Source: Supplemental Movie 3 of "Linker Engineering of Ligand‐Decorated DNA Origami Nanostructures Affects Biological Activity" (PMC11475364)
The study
The authors build rectangular DNA origami (70 × 100 nm), each designed with five biotin sites for streptavidin on its upper side, and compare three ways of linking the biotin to the origami. They also use these origami to present EGF to cells, but this movie is cell-free.

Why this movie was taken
It is the example for the conventional linker (CL): one biotin per site, on a C6 linker at the 5' end of a staple strand, within the origami plane. Identification rests on the caption number and supplement list; no label in the frames confirms the linker. Origami were adsorbed on freshly cleaved mica, covered with buffer containing 200 nM streptavidin and scanned by high-speed atomic force microscopy. There is no fluorescence; the false colours presumably show height (no colour key). Single panel. Recordings were made at 20 frames per second (50 ms per frame) for about 105 s; the clip's playback rate is not stated, and there is no printed clock or scale bar.

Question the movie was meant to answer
How does streptavidin occupancy at the individual sites behave over time during scanning?

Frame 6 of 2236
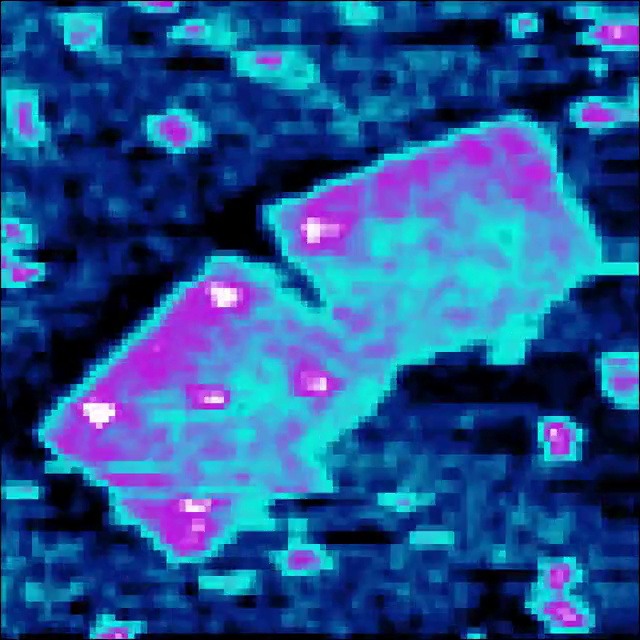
The system is a small binding assay built from DNA. Staple strands fold a long scaffold into flat, rectangular origami, and five staples in each carry a biotin on a short C6 linker. Streptavidin, a tetrameric protein with four biotin pockets, can dock at each site from the 200 nM pool above. In solution this bond normally lasts hours to days, so a site that empties within seconds would suggest tip force, a strained or poorly accessible biotin, or loss of the linker or staple, rather than ordinary unbinding. Free streptavidin could then refill a site only if its biotin remained reachable. Repeated scanning will test that balance.

Two origami lie against each other on the mica, joined along part of their facing edges, probably by base stacking at helix ends. The lower-left one carries five tall peaks, four near its corners and one central, so all its designed sites appear occupied. Its neighbour shows one clear peak, near a corner by the junction; its other sites are empty, inaccessible or not resolved in this scan, and the raised band along its outer edge is not a discrete protein. The small particles on the mica are probably adsorbed streptavidin, though stray staples are possible.

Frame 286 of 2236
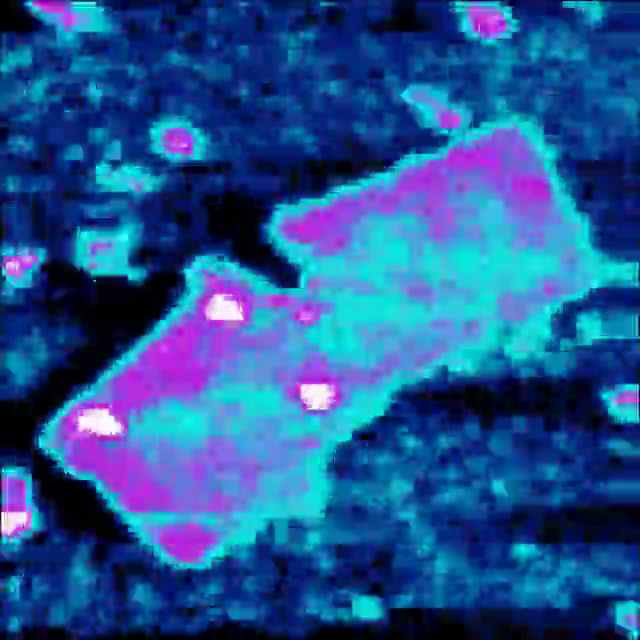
The biotin sites exchange streptavidin unequally and far faster than ordinary unbinding allows. Every corner site of the lower-left origami empties and refills at least once over these 14 s. Each outer-edge site is lost once: the notch-side one near 2 s, the farther one near 7.6 s, each for 0.6 s or less. The inner site near the junction empties seven times, never for more than about 0.8 s, and the lowest corner about ten times, ending empty. The central peak, always the smallest, is gone by about 1 s and doesn't return.

Other work shows that a fast AFM tip can break single-biotin attachments (PMC7496922), so tip force is the likeliest cause. For biotin on duplex DNA, reported on-rates imply mean waits of roughly 0.1 to 2 s at 200 nM (PMC6394990), so capture from the pool could refill sites this quickly. Return of the displaced protein would look the same.

A smaller bump flickers closer to the lowest corner's tip, sometimes beside the site's own tall peak, so it is a separate feature. The neighbour's only clear peak is missing once near 1.4 s, returns, then is lost near 13 s. Particles on the mica keep shifting, consistent with loosely adsorbed streptavidin.

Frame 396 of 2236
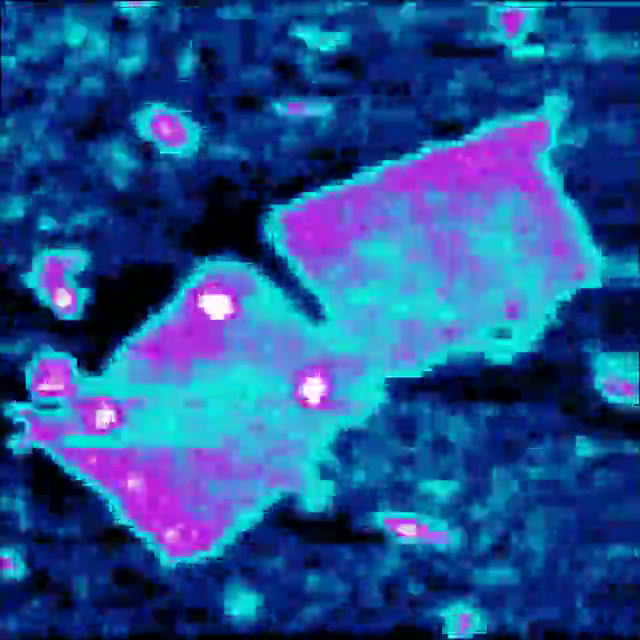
Streptavidin keeps cycling on and off the lower-left origami, so these biotins remain usable after a loss. Over about 5.5 s the outer-edge site nearest the notch is lost twice, near 0.8 s and 3.4 s, and each time holds a tall peak again within about 0.6 s. The inner site near the junction empties five times, for about 1 s at most, and is occupied at the end. The lowest-corner site also refills repeatedly, but its last tall peak stands at about 4.2 s, leaving only weak bumps nearer the corner tip. The farther outer-edge site is occupied in every sample, though its peak shrinks at the end.

Because peaks return to the same places, these losses don't usually remove the biotin or staple. At 200 nM, capture from solution could be this fast, but a tip-displaced protein rebinding would look similar. Mobile particles brush the origami's edge without visibly docking.

The central site never refills, and the neighbour gains no lasting peak despite sharing the same pool. Both held a peak earlier, so probably their attachment points were lost or became shielded, unless those peaks were nonspecific.

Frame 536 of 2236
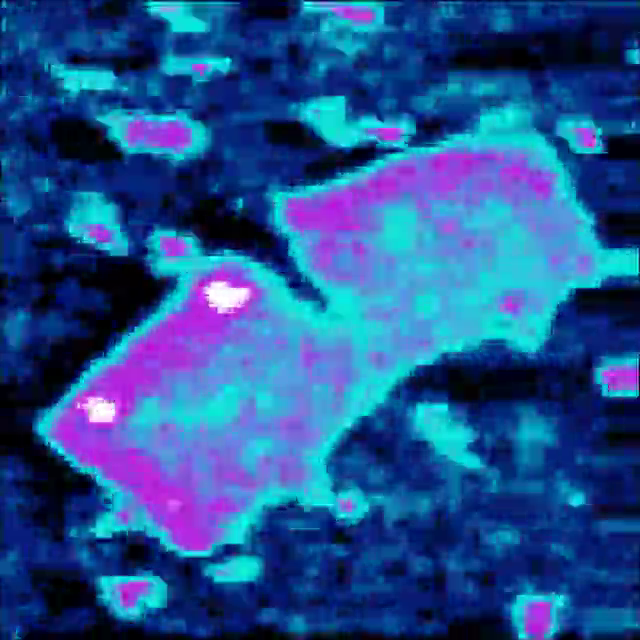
Streptavidin occupancy on the lower-left origami narrows over these 7 s to the two outer-edge sites. The outer-edge site nearest the notch empties about a third of the way through, for less than 0.4 s. Streaks and displaced particles cross that corner as it is lost and regained, so the tip probably knocked or dragged the protein. Either recapture from the 200 nM pool or return of the displaced protein could explain such a quick refill. The other outer-edge site is occupied in every sample.

The inner site near the junction is last occupied at about 0.5 s and looks empty for the remaining 6.5 s. Its earlier vacancies lasted 1 s or less, so a blocked biotin or a lost staple is now more likely than chance. The lowest-corner site also stays empty throughout, about 8 s since its last tall peak. The bumps that flicker there sit roughly 10 to 15 nm nearer the corner tip, off the rectangle formed by the four corner sites, so they are probably not protein on that biotin. The centre and the neighbouring origami gain no clear peak, though mobile particles, probably streptavidin, remain plentiful.

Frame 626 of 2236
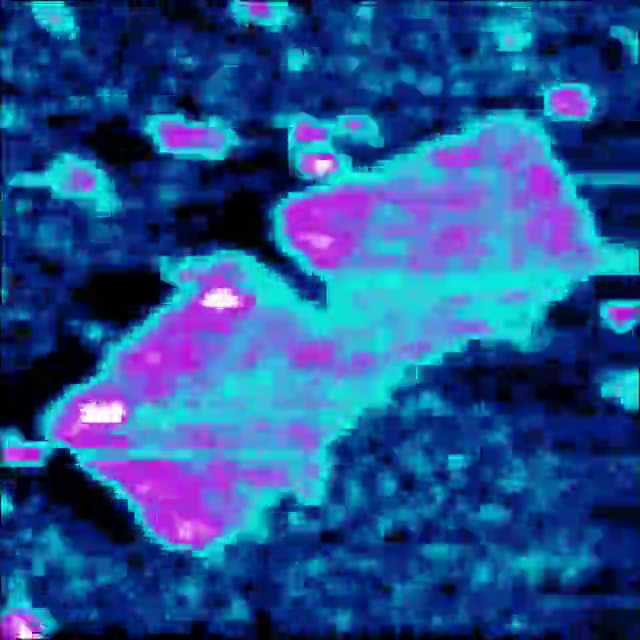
The two outer-edge sites on the lower-left origami keep their streptavidin through these 4.5 s, with a tall peak at both in every sample. For the site nearest the notch, this follows four earlier losses, so a refilled protein can withstand repeated scanning, at least briefly. It was probably recaptured through biotin, although brief unseen exchanges can't be excluded.

The inner site near the junction shows no tall peak, extending its vacancy to about 11 s. Streptavidin at 200 nM would usually rebind faster than that, so a blocked biotin or lost staple becomes more likely, but isn't proven. The centre also stays empty.

The lowest-corner site shows only two faint, momentary bumps; most of the flicker there lies off the site, nearer the corner tip. A particle abuts the corner midway and is gone within a second, suggesting contact without lasting capture. The neighbour ends with a faint bump near its notch-side corner, too low to call a binding event. Mobile particles on the mica, probably streptavidin, keep changing position, so protein is still available nearby.

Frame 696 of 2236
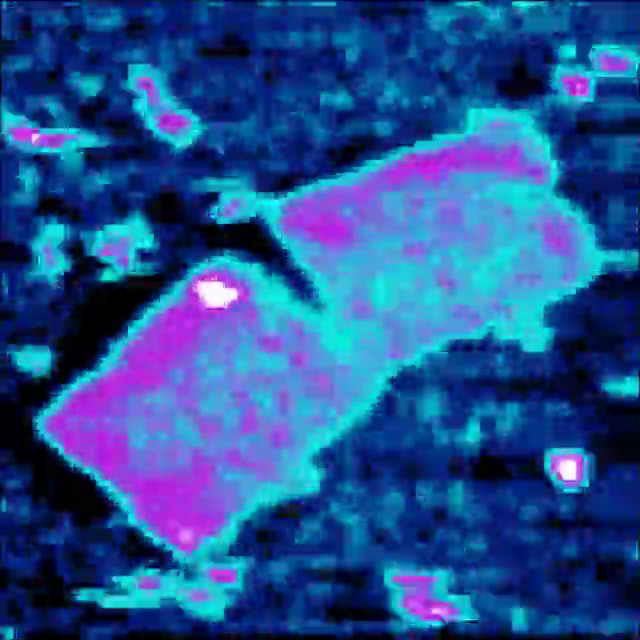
The outer-edge site farther from the notch loses its streptavidin after the longest occupancy so far, about 27 s since its only earlier loss was refilled. Its peak dwindles to a small spot midway and recovers within 0.2 s. It is full again until just before the end, shrinks to a small spot and is gone 0.2 s later. Those dips may reflect a protein shifting under the tip or a quick exchange, and tip force probably contributed to the loss. The corner of the origami beneath remains intact, so the protein came off without visible damage to the DNA sheet. Whether its biotin or staple survived will show only if the site refills.

The site nearest the notch keeps its streptavidin throughout, leaving one clear protein on this origami. The inner site near the junction stays empty, now for roughly 14 s, strengthening the case for a disabled site. The lowest-corner site is empty too, with bumps only nearer the corner tip, and neither the centre nor the neighbour captures a protein. A tall particle is now on the mica, but nothing links it to the lost protein.

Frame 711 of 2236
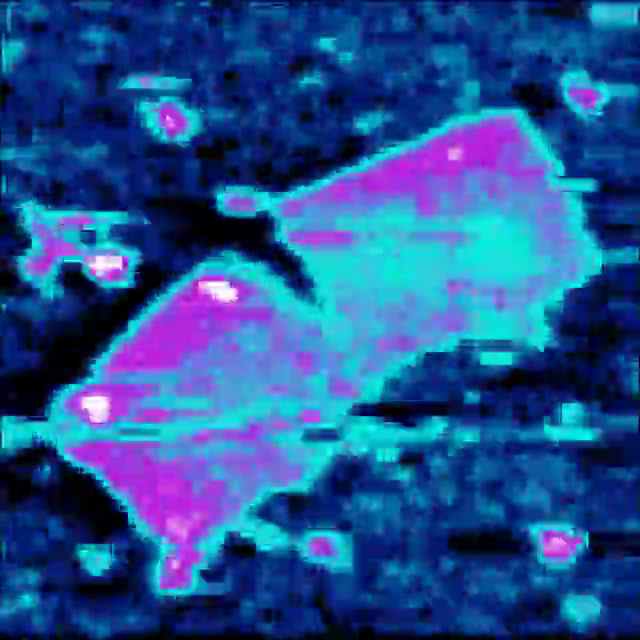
The outer-edge site farther from the notch recaptures a streptavidin, which answers the question left by its loss: its biotin and staple survived and stayed reachable. The site is still empty for the first quarter-second, but a low bump appears against the adjoining edge of the origami. Streaks then cross that corner, and a tall peak stands at the site by about 0.65 s and remains at the end. That order suggests a mobile protein met the edge and then docked, although the bump can't be traced into the site. Capture from the 200 nM pool or return of the displaced protein would look the same, and the vacancy lasted at most about 0.8 s.

The site nearest the notch keeps its protein throughout, so two sites are occupied again. The inner site near the junction and the centre stay empty. A particle touches the lowest corner at the end, without a tall peak at the site there. The band of streaks across the origami just below the refilled site extends onto the mica, so it reflects a tip disturbance rather than a break in the DNA.

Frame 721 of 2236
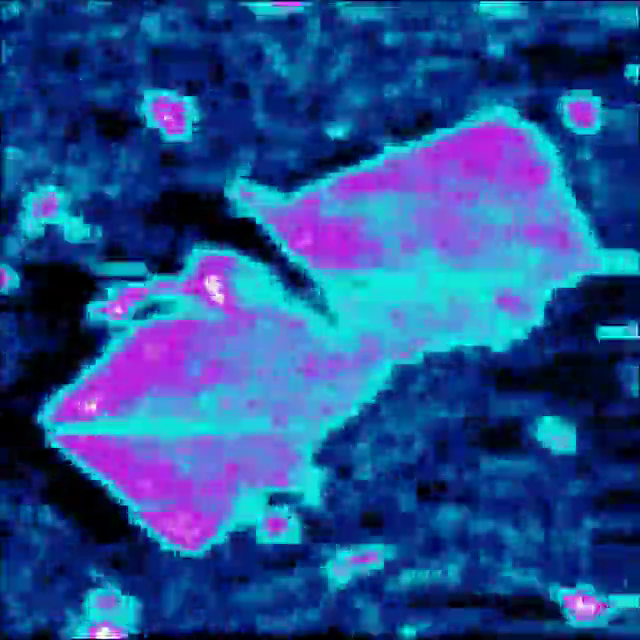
The bound streptavidins are disturbed again, and the origami's outer edge with them. Both outer-edge sites still carry tall peaks halfway through this half-second, but by the end the recently refilled one is only a faint spot. A similar dip preceded its last loss, so the protein may be tilting under the tip, partly detached or already exchanging. The site nearest the notch keeps a smaller, distorted peak.

Beside that site, a thin arm now reaches out from the edge around a small gap and ends in a raised particle, while a taller particle just off this edge has left its place. Probably the tip pushed that particle, likely streptavidin, against the origami. A frayed DNA strand pulled outward is another possibility, but the arm runs along the scan lines and appears in only one distinct scan, so dragging could explain it.

The particle touching the lowest corner comes away onto the mica, another contact without capture. The centre and inner site stay empty.

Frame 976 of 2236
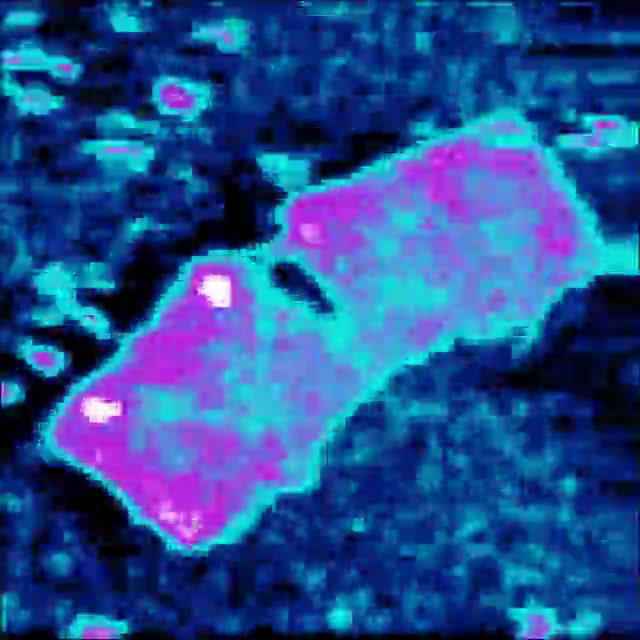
Both outer-edge sites on the lower-left origami recover at once and stay mostly occupied through these 12.75 s. Both have tall peaks within 0.2 s of the disturbance, so the faint spot was either a brief tilt or a very quick exchange. The farther site then empties once, near 7.8 s, leaving a clean corner, and is tall again in the next sample, after less than 0.4 s. The notch-side peak nearly vanishes once, near 10.4 s, and recovers as fast. The arm is gone within 0.2 s and the edge is whole by about 0.6 s, which favours tip dragging over lasting fraying of the DNA.

Tall particles, probably streptavidin, press against both corners, at about 5.6 s beside the farther site and two-thirds through beside the notch-side one, and leave again; neither adds a lasting second peak. The inner site shows no clear peak, extending its vacancy to about 28 s. The lowest-corner site stays empty, with bumps only nearer the corner tip.

The origami corners meet across the notch's mouth from about 0.6 to 6 s, reopen, then meet again at the end. A tall particle sits in the bridge once, near 5.4 s, so lodged particles explain at least part of this contact; flexing or end-stacking may add to it. The neighbour's low bump is not yet a secure binding event.

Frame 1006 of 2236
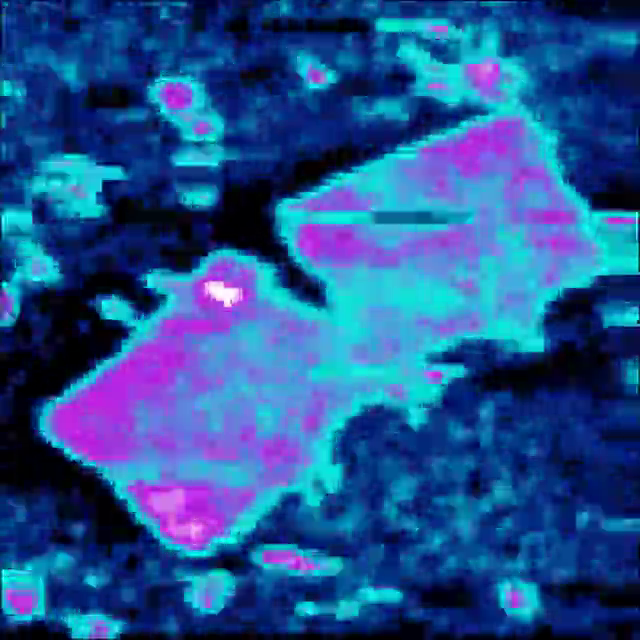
The farther outer-edge site loses its streptavidin again. It holds a tall peak until about 1.25 s, when the peak is smaller and a low bump lies beside it along the edge; both are gone a quarter-second later. The bump could be a passing particle or the protein itself being dragged. Since this site refilled before, its biotin probably survives. The notch-side site stays occupied throughout.

The bridge across the notch opens after about 0.5 s, so it was not stable end-stacking. As it opens, a thin arm rises from the notch-side corner, then lies toward the outer side with a raised particle, and shrinks to a short spur. A frayed strand or loosely tethered protein swinging around that corner would fit, as would a separate particle brushing past. The recurrence of an arm here makes local fraying more plausible than I suggested earlier.

The neighbour's low bump vanishes at once, so it was not lasting capture. The edge below the junction ends ragged with a particle against it, possibly a tip disturbance, while the lowest corner shows only low bumps.

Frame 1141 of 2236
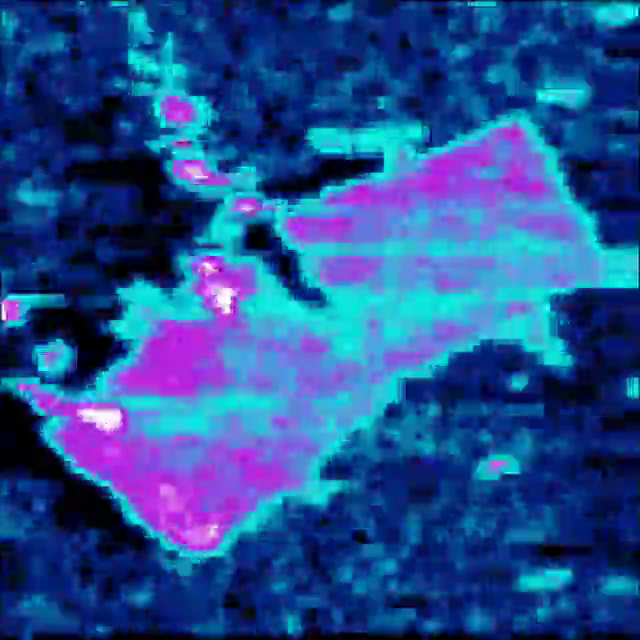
Both outer-edge sites on the lower-left origami show again that their biotins are reusable. The farther site, just emptied, holds a tall streptavidin peak again within 0.2 s, then empties for one sample near 2.6 s and refills. The notch-side site empties by about 2 s, after some 30 s of unbroken occupancy, and is tall again within about 0.6 s. Recapture from the pool and return of a displaced protein remain equally possible.

A tall particle hovers just off the notch-side corner for about 1.5 s before that loss. As the peak goes, a thin arm reaches from the edge, and when the site refills a companion particle lies at the arm's end. The companion later sits against the main peak on its outer side, but it comes free onto the mica several times and rejoins, so it is loosely held. A second streptavidin stuck nonspecifically fits, as does one on a frayed strand; the sequence also suits a displaced protein lingering beside its old site.

At the end, the adjoining edge is ragged, and a beaded chain runs from this corner past the neighbour's corner onto the mica. Loosened DNA carrying proteins could explain this, but so could particles dragged by the tip. The centre and inner site stay empty, and the neighbour captures nothing clear.

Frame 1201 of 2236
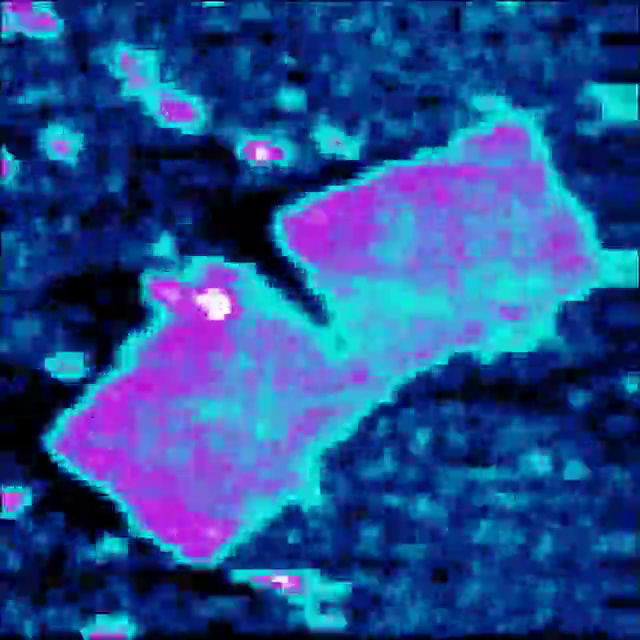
The farther outer-edge site on the lower-left origami now loses its streptavidin three times in 3 s. It is empty at about 1.4 s, 2.0 s and 3.0 s, and after each of the first two losses a tall peak is back 0.2 s later, so occupancies last as little as about half a second. The biotin therefore survives each loss. Repeated tip displacement of a poorly held protein fits better than ordinary unbinding, and such fast returns suit a protein that rebinds before escaping, though the fastest reported on-rates would also allow capture from the pool. The notch-side site holds a tall peak in every sample under the same scanning.

Beside that site, the companion peak is absent at 0.5 s. A low ledge then extends outward at 1 s, and a tall companion stands on it from about 1.2 to 2.8 s before shrinking. Its return at this protruding spot favours a local tether, perhaps a frayed strand holding a second streptavidin, though nonspecific sticking remains possible.

The beaded chain breaks up within 0.2 s and the ragged edge recovers, so most of it was probably loose particles. A brief bridge across the notch also reopens. The centre, inner site and neighbour gain no clear peak.

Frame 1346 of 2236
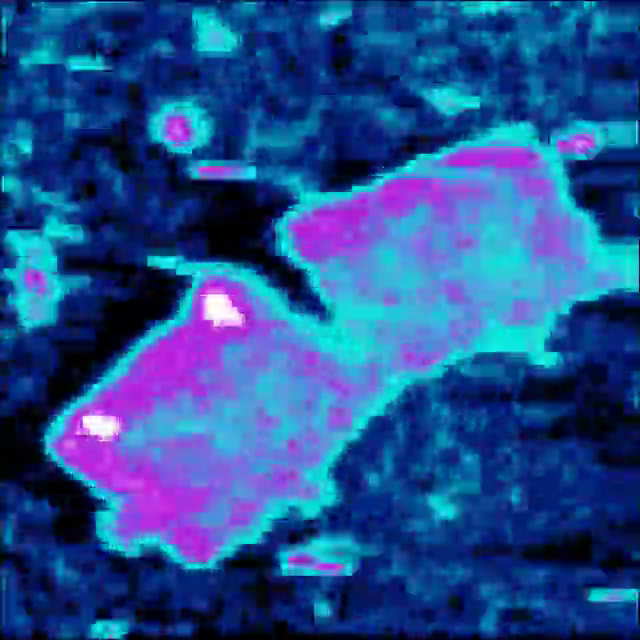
The farther outer-edge site on the lower-left origami recaptures a streptavidin and now keeps it. A full peak is back within 0.2 s, and every later sample over these 7 s shows one, though it dwindles to a small spot at about 1 s while the nearby corner is ragged. This biotin has therefore survived yet another loss, and the longer stay shows how variable occupancy is at one site. Unseen exchanges remain possible. The notch-side site stays occupied throughout.

Beside that site, the companion moves outward, joined to the edge by a low ledge at 1.2 s and a thin neck at 2.4 s. By about 3 s it has come off the smooth corner, and a tall particle lies free on the mica nearby, probably the companion. A loose, nonspecific contact now fits better than the lasting tether I favoured, although a strand could have left with it.

The lowest-corner site stays empty; a bump stands clear for about 2 s, but again nearer the corner tip. A low ledge ends on the adjoining edge, perhaps from a particle seen beside it about a second earlier. The centre, inner site and neighbour gain no clear peak.

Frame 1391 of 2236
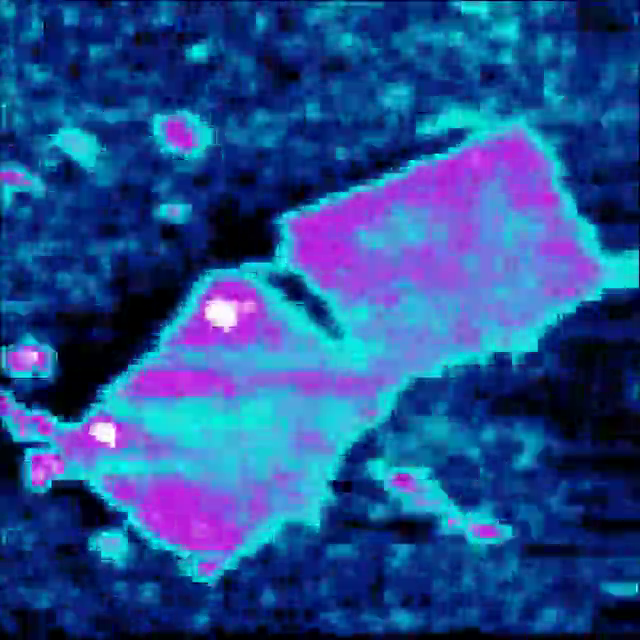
Both outer-edge sites on the lower-left origami keep a streptavidin peak in every sample of these 2.25 s, even while mobile particles, probably more streptavidin, crowd the farther corner. One abuts that corner at 0.75 s and is gone by 1.15 s. A string of them touches the edge at 1.5 s, and at the end several join the corner itself. None yields a second stable peak, as expected if the biotin is already occupied and these contacts are weak or tip-driven. The farther protein's peak shrinks at about 1.85 s and partly recovers, so it may have tilted or been swapped unseen.

The ragged lower edge straightens within 0.35 s, favouring an adhering particle over damaged DNA. The lowest-corner site stays empty; the low bumps flickering there still lie nearer the corner tip than the site did. The corners bridge across the notch once more at the end, but earlier bridges reopened. The centre, inner site and neighbour gain no lasting tall peak; a faint bump near the neighbour's notch-side corner disappears within about a second.

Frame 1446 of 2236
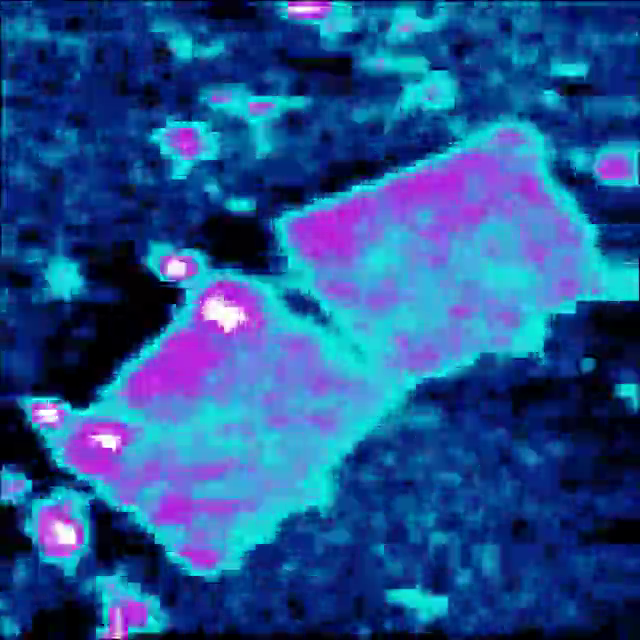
The farther outer-edge site on the lower-left origami loses its streptavidin and holds one again within about 0.6 s. By 0.3 s its peak is gone while the edge beside it is ragged, and 0.2 s later the particles crowding that corner have gone too, leaving it clean and intact, so tip sweeps could have removed both. A tall peak is back by 0.7 s and present in every later sample, although small at the end, showing yet again that this biotin is reusable. With so many particles nearby, recapture from the pool or return of the displaced protein fits equally well.

A low bump sits beyond that corner from about 0.9 s, and a taller particle lies beside it at the end, probably weak contacts rather than a second bound protein. The notch-side site stays occupied, and a tall particle now abuts its corner too.

A bump near the lowest corner is clearer from about 1.4 to 2.3 s, then fades, but it is nearer the corner tip than the biotin site, which stays empty. The centre, inner site and neighbour remain without a tall peak. The bridge across the notch is closed in most samples, with a few momentary openings.

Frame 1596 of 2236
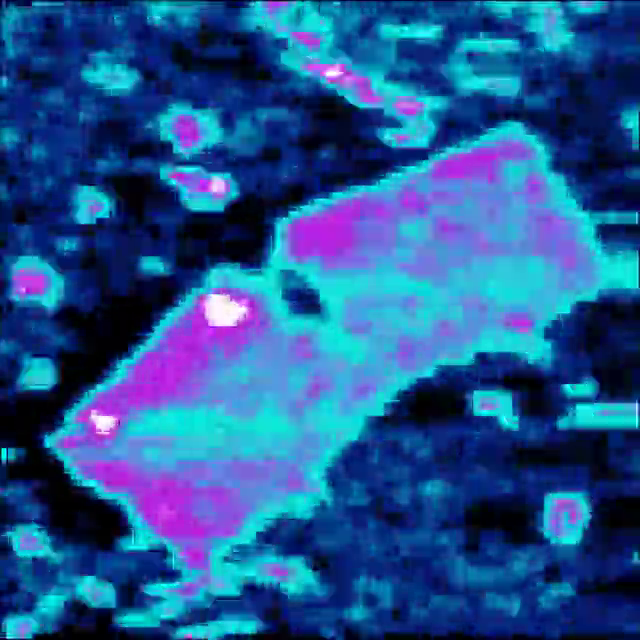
The lower-left origami enters a steadier phase, with both outer-edge sites carrying streptavidin in nearly every sample of these 7.5 s. The farther site is empty once, at about 0.55 s, while a streak and string of particles cross the edge between the two sites and the notch-side peak is also distorted; both are tall again 0.2 s later. One tip disturbance probably affected both proteins. From then on the farther site holds on, though its peak sometimes shrinks, perhaps from tilting.

The particles beside both occupied corners are gone by 1.25 s, and others touch the edges later without staying, so these were weak contacts. One particle on the mica barely moves while others come and go, suggesting that adsorbed streptavidins differ in how firmly they stick.

The inner site has now lacked a clear tall peak for almost a minute, strongly favouring a disabled biotin, and the lowest-corner site for slightly longer. The centre and neighbour capture nothing lasting.

The bridge across the notch persists, and at times, near 4 s and after 6 s, the slit behind it shortens to a small hole. More helix ends may have stacked along the facing edges, though slight flexing could also close the seam.

